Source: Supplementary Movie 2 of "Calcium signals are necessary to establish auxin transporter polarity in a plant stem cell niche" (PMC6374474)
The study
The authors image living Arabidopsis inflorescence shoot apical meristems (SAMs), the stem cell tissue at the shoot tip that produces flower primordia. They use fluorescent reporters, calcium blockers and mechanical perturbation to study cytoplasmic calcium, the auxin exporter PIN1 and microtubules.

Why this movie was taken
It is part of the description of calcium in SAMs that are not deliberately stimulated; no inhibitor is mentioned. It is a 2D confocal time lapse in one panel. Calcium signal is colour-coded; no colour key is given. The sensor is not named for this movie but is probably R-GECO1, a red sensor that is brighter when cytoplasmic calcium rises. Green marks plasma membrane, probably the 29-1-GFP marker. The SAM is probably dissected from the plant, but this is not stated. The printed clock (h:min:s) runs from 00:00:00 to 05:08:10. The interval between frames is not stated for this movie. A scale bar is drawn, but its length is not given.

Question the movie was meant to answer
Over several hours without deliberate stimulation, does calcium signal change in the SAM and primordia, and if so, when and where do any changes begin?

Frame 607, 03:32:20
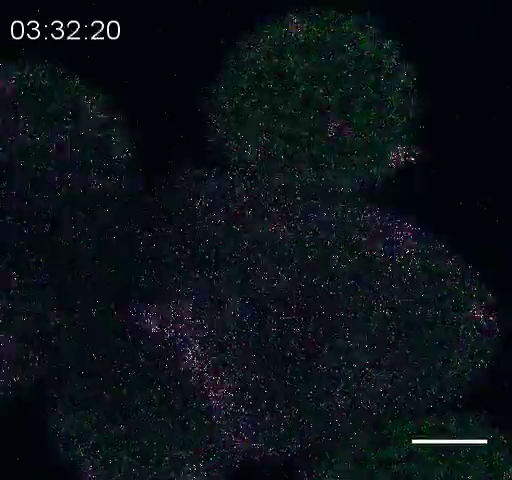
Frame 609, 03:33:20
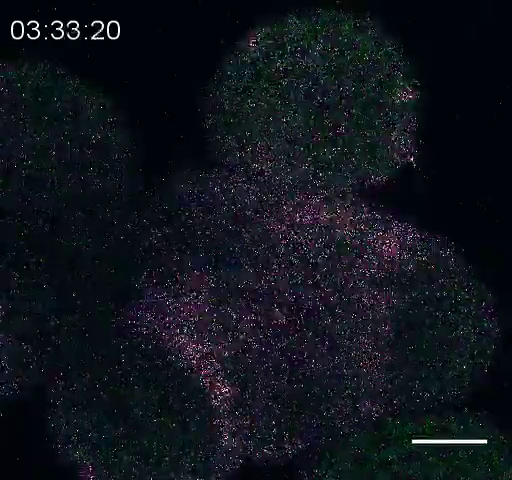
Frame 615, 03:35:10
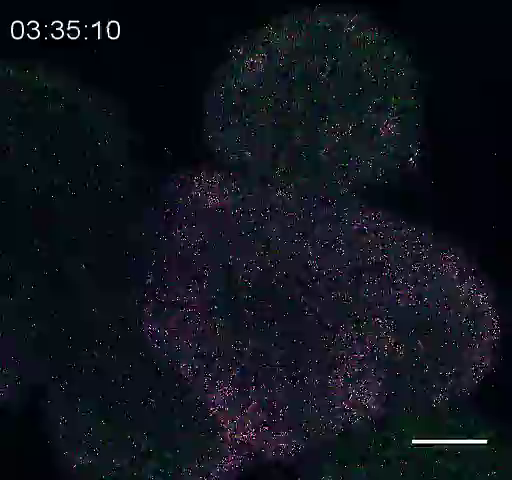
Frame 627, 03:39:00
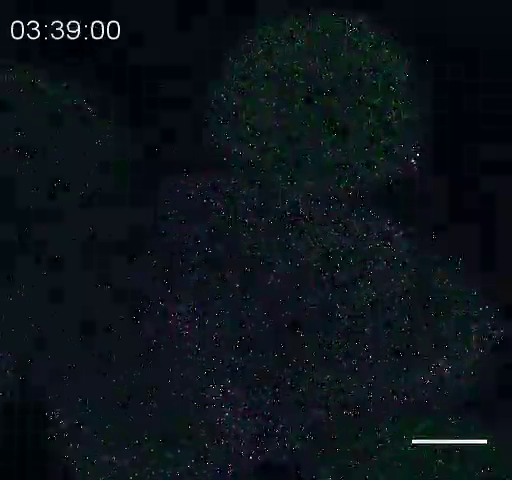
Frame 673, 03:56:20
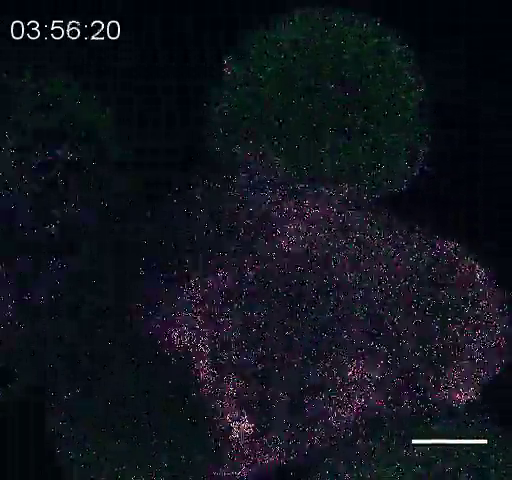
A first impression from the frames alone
The round bud joins alternate broad rises: yes, no, yes, no. The bud's own dome shows scattered raised sensor signal during the rises peaking near 214 and 259 minutes. It stays almost quiet during those near 237 and 285 minutes, although the meristem flank beside it is active each time. Two-to-one following is what an excitable tissue with a longer recovery time than its neighbour would show. If so, the bud receives the meristem's signal but can answer only every second one. Bud base cells were active at 257 minutes, before the bud's face at 258, which fits entry across the boundary. Only four events are available, so chance or a shifting section could give the same pattern. The two-to-one explanation is my inference.

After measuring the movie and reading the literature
Flower bud joins only some meristem calcium rises
In one five-hour movie a young flower bud lit up strongly across its face in only 2 of the 9 meristem calcium rises for which it could be measured, and although its last four read yes-no-yes-no, that is too few events, after five misses, to show that it answers every second rise.

The test the 2:1 idea needs, pacing the bud at short and long intervals or a long run of rises in raw z-stacks, cannot be done with this file. The longer series that is available speaks against it.

The shoot meristem in this movie undergoes broad cytoplasmic calcium rises, and a round flower bud touches its flank. The observation holds for one bud over four rises. Bud red signal rose by 12.3, 3.9, 15.7 and 2.9 grey levels while the meristem rose by 17.5, 18.7, 16.8 and 13.6. Bright bud pixels increased 10- to 20-fold in the two 'yes' events and about twofold, staying under 1 %, in the two 'no' events. The misses are not perfectly silent. A slow bump of 20-30 % size follows them by a few minutes; similar tint shifts in background and an inactive primordium suggest compression, but a weak delayed response remains possible.

Entry from the meristem is seen in one of two responses. At 258 minutes signal rose at the flank and bud base, then mid-bud about two minutes later, then the top. At 214 minutes bud and meristem rose in the same kept frame, after spots on the bud itself.

Counting all rises for which the bud could be measured, it responded strongly in 2 of 9: N N N N N Y N Y N. A rested, slowly recovering bud should have answered the first. The five early misses are weaker evidence, because the section then cut a small separate cap with patchy activity of its own, and a possible tip response at 79 minutes cannot be scored.

In Movie 1, with rises about 24 minutes apart, four organs responded in 6, 5, 4 and 6 of 6 rises. One primordium went large, small, large, small, then large, large; the second value is cut by a display step. So uneven joining repeats, but sustained alternation does not. Movie 3 was weak and irregular.

My reading is that rises reach the bud base and only sometimes continue. The unequal response is seen; its cause, whether boundary coupling, bud excitability or tissue outside the plane, is untested.

The source paper measures the meristem only, in Fig. 3 and Supplementary Figs 5 and 10. It mentions rises starting in primordia, and a reviewer mentions spread into them. Boundary-confined waves and refractory behaviour are described in fly wing discs, and variable wave extent has been modelled there. Only the per-bud count is new, and it is small.

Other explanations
(1) 2:1 following from slow bud recovery (about 12 %). For: last four YNYN; the left primordium of Movie 1 alternates large/small over its first four rises. Against: five misses before the first response, when the bud should have been rested; that primordium then gives two large responses in a row and answers 6 of 6; lower-right bud 5 of 6 at the same pace. Two responses placed at random among nine are spaced by one miss in 7/36 = 19 % (my calculation); a fair coin gives YNYN or NYNY in 1/8. 
(2) Section geometry (about 20 %). The bud section grows from r of about 50 to 115 px, so the early misses sample a small separate cap and are weaker evidence than the late ones. Between 214 and 284 min the section changes little, so it explains the last four poorly. 
(3) Bud's own events, sometimes coinciding (about 10 %). For: spots on the bud at frame 607 and simultaneous rise at 609. Against: base-to-top spread at 258. 
(4) Codec or display artefact for the strong responses (under 3 %): bright bud pixels rise 10- to 20-fold at 214 and 258, with none in background and under 1 % in the far-left primordium. It may well account for the weak bumps.

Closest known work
PMC6374474 (opened): nearest; same movie and oscillations, primordia named as origins, spread to primordia noted by a reviewer. Not there: a count of which rises each bud joins. PMC5317010 (opened): fly wing-disc calcium waves confined at domain boundaries, with a proposed refractory period; same kind of partial spread, different tissue, no 2:1 following in the passages read. PMC8601605 (opened): model in which cell excitability and gap-junction coupling set whether signals stay local or cross the tissue; animal only. PMC5783887 (search result only, not opened): 2:1 conduction in the heart, an analogue of the proposed mechanism. What is left as new is only the per-bud count (2 of 9 here; 4-6 of 6 per organ in Movie 1). Six of ten searches used; none returned a plant report of buds skipping rises.

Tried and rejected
Threshold R>G+25: too sparse in the bud to score events. SAM amplitude as the cause: 237 has as large a SAM rise as 214 and 258. Codec as the whole explanation: rejected for the strong responses only. Movie 1 as a clean 1:1 control: softened after a check, because the left primordium's sizes alternate over its first four rises and its null has only 10 overlapping windows. Lags under about 1 min are not resolved (every second frame, interpolated clock).

